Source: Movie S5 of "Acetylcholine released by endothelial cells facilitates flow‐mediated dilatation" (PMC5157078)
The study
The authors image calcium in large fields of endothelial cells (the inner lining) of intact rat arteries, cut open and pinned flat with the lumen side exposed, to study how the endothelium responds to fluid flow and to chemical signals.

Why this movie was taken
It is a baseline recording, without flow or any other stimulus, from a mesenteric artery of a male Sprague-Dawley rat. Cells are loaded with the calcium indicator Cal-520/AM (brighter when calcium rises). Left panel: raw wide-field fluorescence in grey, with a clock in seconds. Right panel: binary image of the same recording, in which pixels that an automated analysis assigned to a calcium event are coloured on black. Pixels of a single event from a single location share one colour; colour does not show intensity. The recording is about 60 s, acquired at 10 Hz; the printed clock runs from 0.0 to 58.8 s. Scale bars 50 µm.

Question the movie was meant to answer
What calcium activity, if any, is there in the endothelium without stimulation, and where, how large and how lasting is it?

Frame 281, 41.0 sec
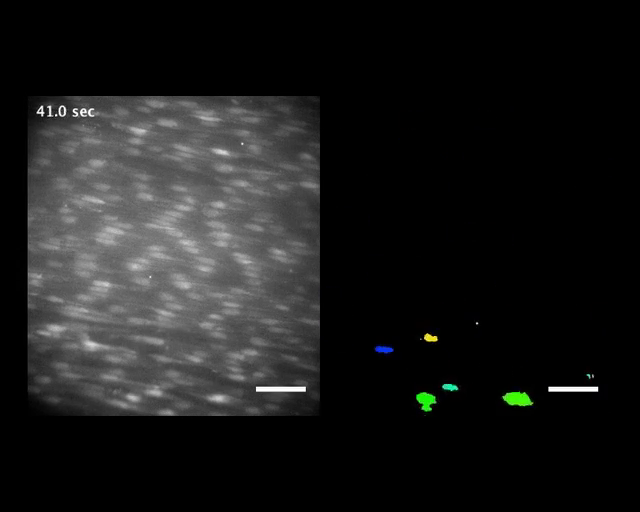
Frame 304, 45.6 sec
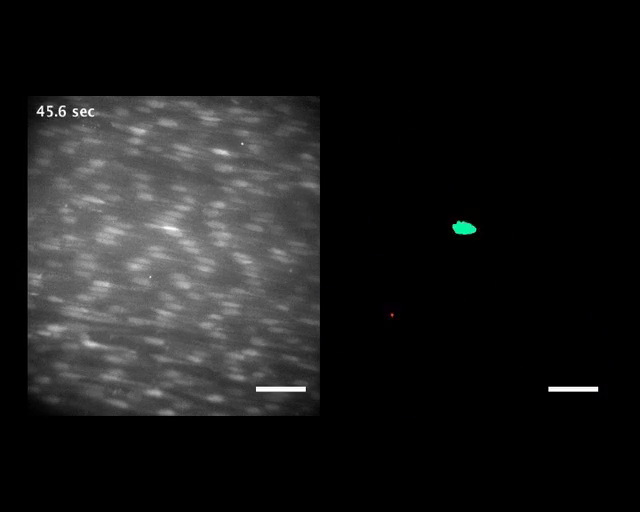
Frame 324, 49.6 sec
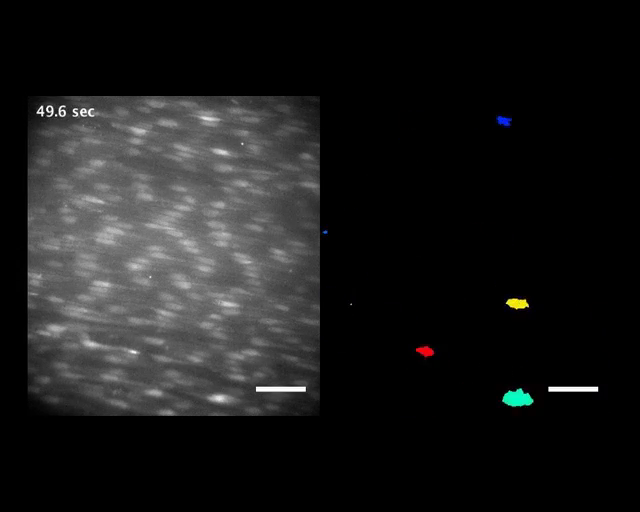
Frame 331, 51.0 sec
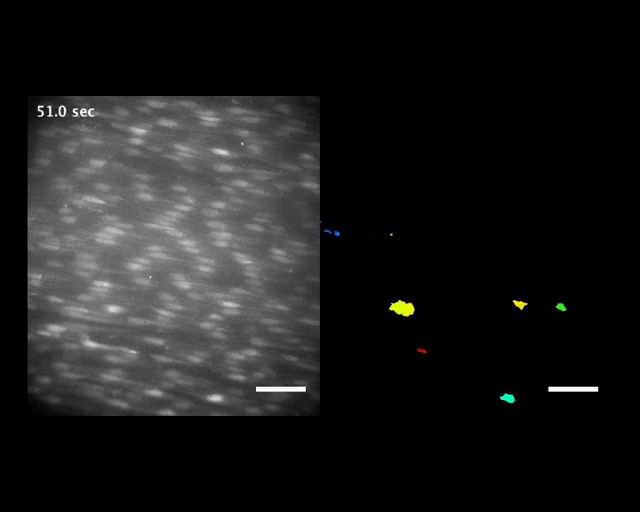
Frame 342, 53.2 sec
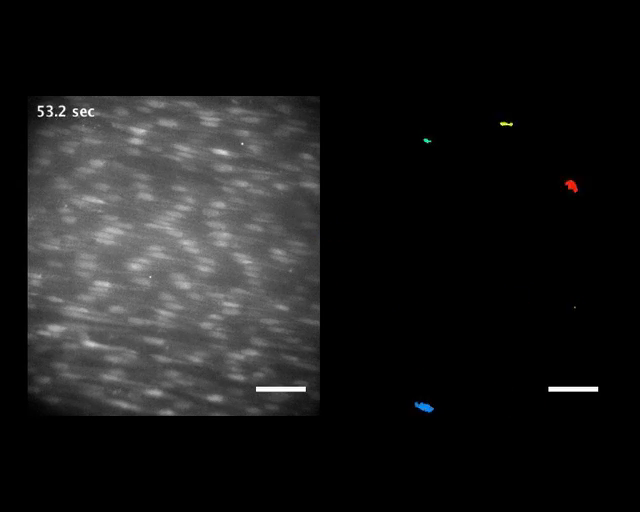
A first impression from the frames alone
The same distant cells fire together in successive bouts (about 41-42, 49 and 57 s). Seen: the upper and lower-edge cells are both active around 41-42 s, again at 49.6 s and again at 57.0-57.2 s. The slow lower cell between them is active at 49.6 s and 57 s, and one of the later end-to-end pair is active at 50-52 s and 57.4-58 s. The notes tested only pairs 10-45 µm apart, so long-range co-firing was not examined. The leading cell appears to differ between bouts, which argues against a wave from one of them. Inference: a recurring ensemble under a common drive, or independent oscillators with similar periods that happen to be in phase for three cycles.

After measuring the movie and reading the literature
Distant cells overlap three times, likely by chance
Two calcium-flashing cells about 280 µm apart in one unstimulated artery lining overlap three times in the last 20 seconds, but a record with this many repeatedly flashing cells usually holds such a pair by chance, and the two are not in step over the whole minute.

The decisive test, a longer baseline to see whether the phase holds, cannot be run: there is one 59 s record and no second mesenteric baseline movie.

In this unstimulated rat mesenteric endothelium many cells fire brief, confined calcium transients. I found 38 sites and 76 events; 11 sites fired three times or more. The first reader noticed that an upper and a lower-edge cell, 280 µm apart, were both active near 41-42, 49 and 57 s.

Those overlaps are real. Raw, locally corrected traces peak at 42.2, 48.8 and 56.4 s (upper) and 41.2, 49.8 and 57.8 s (lower-edge), far above noise, with motion under 0.06 px. The leader changes, as stated. But only 3 of 6 upper and 3 of 4 lower-edge events are paired: the upper cell also starts at 10.4, 17.8 and 36.0 s and the lower-edge cell at 29.4 s, each without the other. The cell at (224,274) joins 2 of 3 bouts.

Over the minute the pair is uncorrelated (r 0.02, P 0.42), and 3 of 4 coincidences within 1.5 s has P 0.06-0.08 before any allowance for choosing the pair. Among 23 repeat-firing pairs over 200 µm apart, two reach three coincidences within 1.6 s, against 0.8 expected; 59% of shuffled records hold at least one. Distant pairs show no excess in maximum correlation.

Some results point the other way. Two of 44 distant repeat pairs have P<0.01, neither being the named pair. Sites co-active with the lower-edge cell number 21 against 13.8 (P 0.02; 0.15 after allowing for 11 cells), and its third-best correlation survives at family-wise P 0.011. That statistic was picked after looking and rests largely on one bout near 49-50 s. Pooled onsets show a 7.75 s peak (P 0.02) that fails with a second detector. The atropine section of Movie S9 shows neither rhythm nor excess pairs, but has flow and drug. The upper cell shows no such links (r 0.11 with (224,274)). With four events, weak coupling cannot be excluded.

Fig. 6 appears to be this recording. The paper reports repeat firing but, in what I read, no timing between basal sites; Figs 4 and 8 add none. Later work cross-correlates cells against distance, under agonists (PMC9170162).

Conclusion: the overlap is seen; chance overlap of independent repeat firers explains the named pair best (about 82%). An ensemble is not shown, a shared late episode among other cells remains a weak lead, and mechanism is untested.

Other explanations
(1) Shared episode or weak common drive late in the record, involving the lower-edge cell and others, about 13%. For: sites active within 1.6 s of the lower-edge onsets (over 60 µm away) rise 2, 5, 6, 8; lower-edge correlates with (224,274) 0.61, (109,279) 0.54, (33,201) 0.53, (131,321) 0.52; family-wise P 0.011. Pooled rhythm near 7.75 s, P 0.02. Against: those partners mostly share one bout, near 49-50 s; family-wise P 0.15 by onset count; no excess summed over the 11 cells (P 0.30 and 0.70); the rhythm falls to P 0.10 without the three named cells, 0.11 after removing neighbour-following events, 0.36 without six late-active cells, 0.73 with a second detector, and is absent in S9. The upper cell does not share it: r 0.11 with (224,274), P 0.25; third-best r P 0.69. (2) A specific upper/lower-edge ensemble, about 4%. For: three bouts in a row. Against: r 0.02, four unpartnered events, changing lags. (3) Artefact (focus, lamp, drift, segmentation), about 1%. Against: motion under 0.06 px, transients roughly 40-200 times frame noise, Fig. 6E matches timing at other sites. (4) Wave from one to the other, under 1%: leader reverses; no sweep seen.

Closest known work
Nearest: PMC5157078 (opened, source): same recording and cells, repetitive confined spontaneous events, no timing relation between cells. PMC9170162 (passages opened): cross-correlation against distance with scrambled controls in intact endothelium, strong correlation between close cells, long-range short cuts; same method and tissue type, but under ACh, histamine or IP3 uncaging, not basal. PMC12621180 (passages opened): cross-correlation and network analysis of agonist responses. PMC6891240 (passages opened): spontaneous IP3-receptor events in mesenteric endothelium, no synchrony in the passages read. Seven searches showed no paper on basal distant co-firing. Left as new: nothing established; only an unplotted overlap that shuffles explain.

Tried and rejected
Lamp, focus or drift cause: rejected. Field-wide synchrony by onset variance: no excess. 7.75 s population rhythm: nominal P 0.02, not robust. Bouts around the lower-edge cell: P 0.02, family-wise 0.15; third-best correlation family-wise P 0.011, chosen post hoc, kept as a lead. Lag of about 2 s between onset rate and quiet background: scattered event light could cause it, not interpreted. First S9 run used 0.4 instead of 0.8 s per kept frame and its pre-flow window ran into the flow response; both discarded, atropine section rerun. Template matching gave no sign of a field shared with S2 or S9, though the S9 comparison used a coarse set of scales.

